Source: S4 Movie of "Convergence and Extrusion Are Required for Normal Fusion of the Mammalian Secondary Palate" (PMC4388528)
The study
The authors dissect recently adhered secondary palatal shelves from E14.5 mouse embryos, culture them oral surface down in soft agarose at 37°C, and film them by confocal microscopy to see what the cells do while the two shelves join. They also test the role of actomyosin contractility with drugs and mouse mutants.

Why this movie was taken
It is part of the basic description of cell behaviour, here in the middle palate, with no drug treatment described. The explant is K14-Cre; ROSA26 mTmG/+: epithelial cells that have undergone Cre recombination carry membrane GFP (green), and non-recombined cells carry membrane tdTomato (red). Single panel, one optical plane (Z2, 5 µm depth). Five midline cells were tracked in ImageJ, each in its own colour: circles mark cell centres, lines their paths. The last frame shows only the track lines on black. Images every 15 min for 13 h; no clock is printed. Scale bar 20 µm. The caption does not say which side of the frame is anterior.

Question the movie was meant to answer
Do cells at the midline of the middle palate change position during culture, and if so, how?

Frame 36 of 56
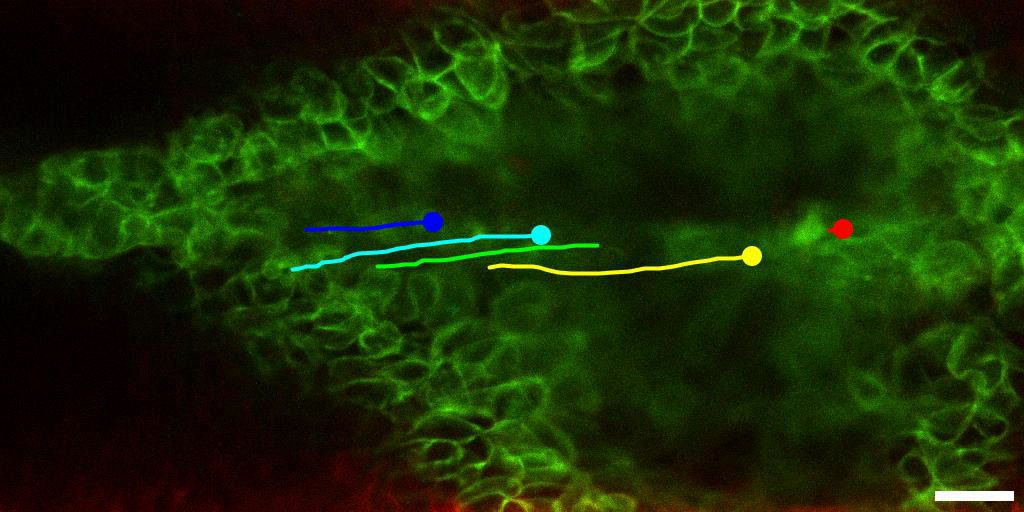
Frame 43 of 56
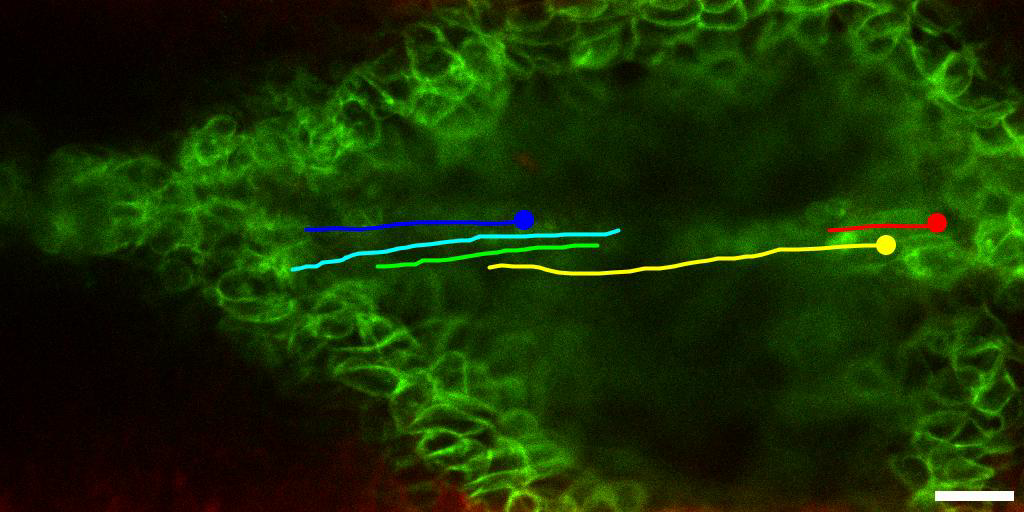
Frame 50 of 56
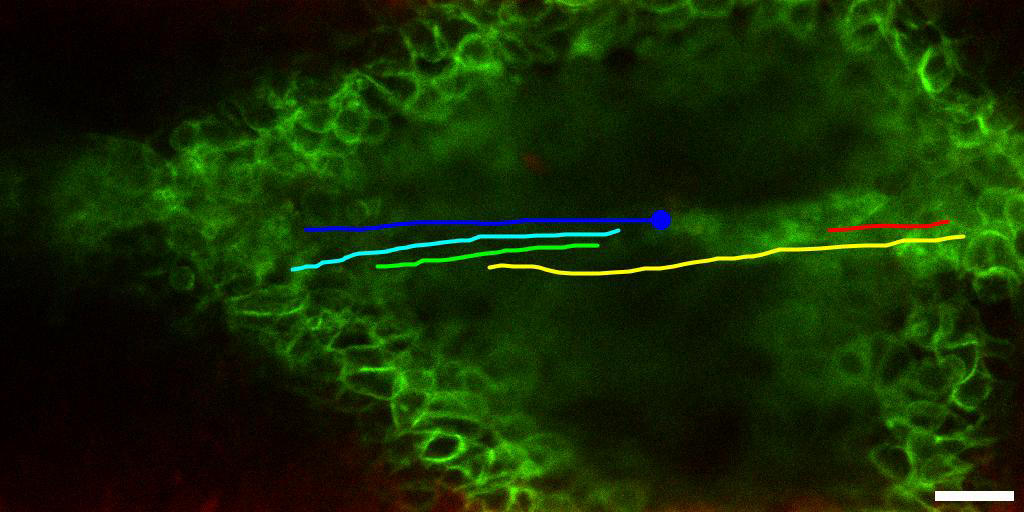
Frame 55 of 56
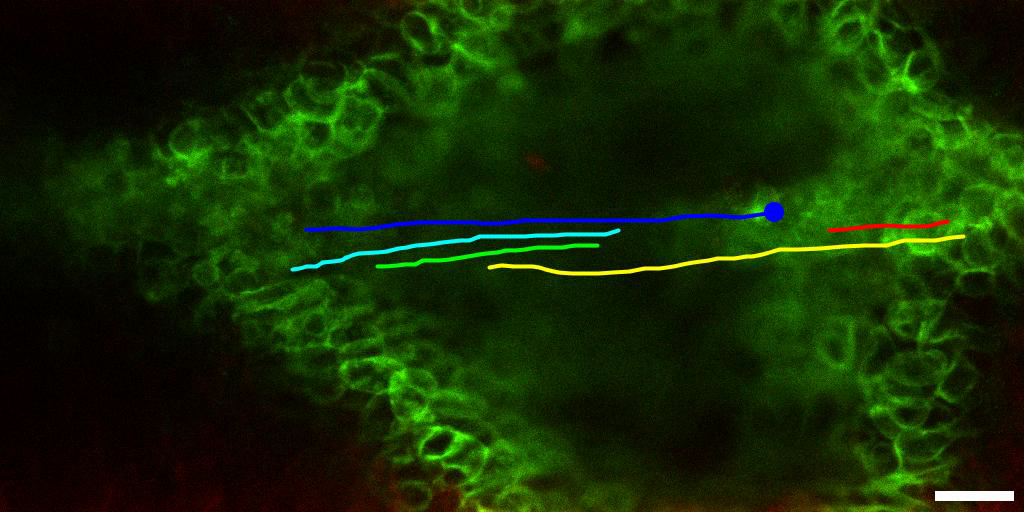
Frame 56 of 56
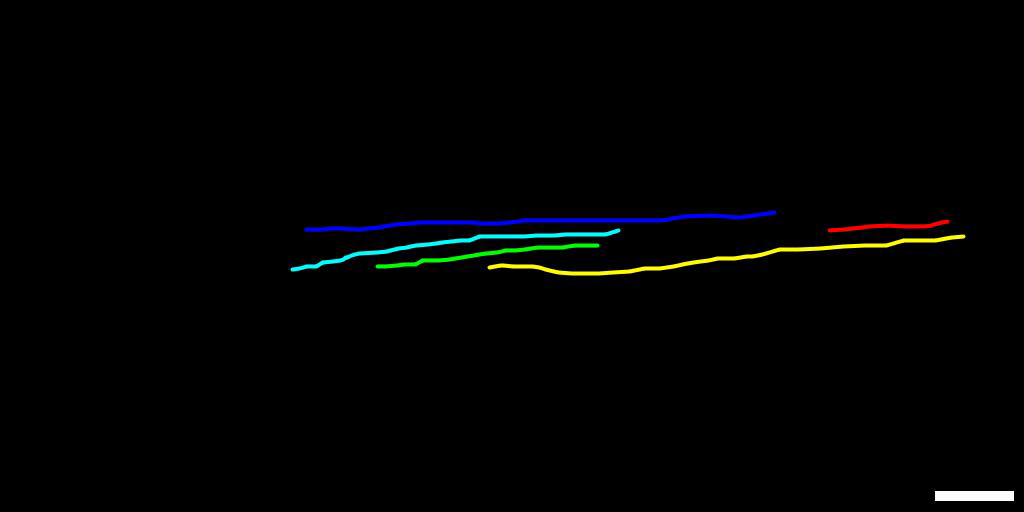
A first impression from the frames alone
Late seam movement looks like retraction of a free-ended epithelial cord, with a burst of speed after a slower phase. Seen: the fourth cell moves about 3-4 µm per step until frame 48, about 5.5 µm in the next step and roughly 10 µm in the step to frame 50, then about 6 µm per step until frame 54 and 3-4 µm at the end. From about frame 49 it sits at the trailing tip of the bright band, which shortens and broadens toward the far rim and leaves only diffuse GFP behind. The fast phase starts just as the lead cell's track ends at the far rim. Inference: the seam may have parted or detached behind this cell, so a coupled cord under tension shortens into the rim. That mode would differ from the earlier streaming and would clear a long stretch of midline at once. Caution: around frames 34-46 the band's trailing edge seems nearly stationary while tracked cells pass it, so part of this edge may be where tissue enters the optical plane.

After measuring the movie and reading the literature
Late seam speed-up: smaller, cause untested
In one film of mouse palate fusion, the rear tip of a strand of midline tissue speeds up late as it moves toward the unfused rim, but its most dramatic tracked step is not seen in the image itself, and whether the strand snapped and pulled back cannot be told from a single thin slice.

When palatal shelves join, the epithelium caught between them must leave the midline. Here midline cells stream along the seam of the middle palate toward the right-hand rim, posterior if the caption's direction is applied. The first reader saw the fourth cell rush forward late, at the tip of the bright band, and suggested a parted cord retracting.

What cannot be done comes first: there is no z-stack, cut or unmarked film, so the cause is untested, and everything rests on one cell in one explant.

The marker behaves as described: 3.3-4.1 µm per step, then 5.2, 10.3 and 5-7 µm, ending at 3.5. Stage shift is excluded. The GFP itself, with overlays masked, gives a milder story. The nearest bright feature lies about 80 px ahead of the marker at frame 46, and the marker closes on it. Tracked by template, it speeds up in 6 of 6 chains, from 1.5-2.0 to 4.3-7.8 µm per frame, but the 49->50 step is 1.5-5.6 µm in 9 of 9, never 10. One of two positive controls tracked through; the other failed after about three frames. The disc covering the feature shifts its centroid by at most 6 px, which cannot explain the acceleration; I had first thought it might.

So the speed-up probably is real and the 10 µm leap probably is marker placement. The leap spans a dim stripe where two other tracks end. Against that, the yellow marker crossed the stripe smoothly, 3 of 9 chains leap over 10 µm one frame later, and 8 of 9 give at least 7 µm at 51->52, faster than any other tracked cell. Against the speed-up itself, green signal falls over the same frames, so a change of plane could mimic part of it.

Retraction is neither shown nor excluded. Broadening, a still feature further along and rim drift toward the tip suit a shortening anchored cord, but also cells piling up. No parting is seen at frame 49; the dim stripe is there from frame 8; the band necked at frames 32-34 without a burst; and the one true break viewed, in S7, opens slowly.

The source paper reports the migration and, elsewhere, seam breakage; the six figures I viewed do not plot this explant. A 2022 study already describes contractile trails that stream, break and merge with surface epithelium. What is left is a late acceleration of one trailing tip, an instance of that known behaviour unless the z-stack shows a cut end.

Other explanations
1. Pure tracking or optical-plane artefact, no real acceleration (about 25%). For: mean green falls during exactly frames 48-52; single 5 µm plane; chains disagree at 50->51, so the template may switch structures; the blue marker sits on haze at frames 34-48. Against: mask bias is at most 6 px; 6 of 6 chains accelerate.
2. Cord parts behind the cell and retracts under tension (about 15%). For: blunt tip, broadening, a still feature further along the band and rim tissue drifting toward the tip are all compatible with shortening of an anchored cord; fast steps then slowing by frames 53-55. Against: no parting event is seen at frame 49; the dim stripe behind the tip dates from frame 8, and 1 tracked cell (yellow) crossed it; a piece of band had already necked at frames 32-34 with no burst; the one real break viewed (S7) is slow. Elastic recoil would be over within one 15 min interval, so only slow contraction could be meant.
3. Other, such as pushing by mesenchyme (about 5%): untested.
Stage drift or a dropped frame is rejected.

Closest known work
Nearest: PMC9188751 (opened in passages). Sagittal-slice live imaging shows midline trails streaming as collectives, often breaking into islands and coalescing with the surface epithelium, with pulsatile actomyosin contraction proposed to move them peristaltically. Same: collective trail movement, breaking, absorption. Differs: E14.75-15.5 slices, oral or nasal direction; I saw no speed-versus-time data in the passages read. Left as new: only a late speed-up of one trailing tip along the antero-posterior axis.
PMC4388528 (source, opened): same migration and, separately, breakage; no burst.
PMC6562562 (opened in passages): unpaired shelf epithelium migrates outward from exposed mesenchyme, ROCK dependent; different geometry.
PMC7566916 and PMC7614165: search hits only, not opened.

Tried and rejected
My first reading, that the burst is mainly a tracking artefact, was narrowed after a check: mask bias (at most 6.3 px) is too small, and 6 of 6 chains accelerate. Kept: only the 10 µm step at 49->50 is unsupported. I also withdrew the still band feature and rim drift as evidence against retraction, since both suit an anchored, shortening cord. Automatic tip position failed; wide-window matching is dominated by haze, though it too gave +16 to +32 px at 49->50 and +27 to +29 px at 51->52. Dropped frame and stage shift rejected.

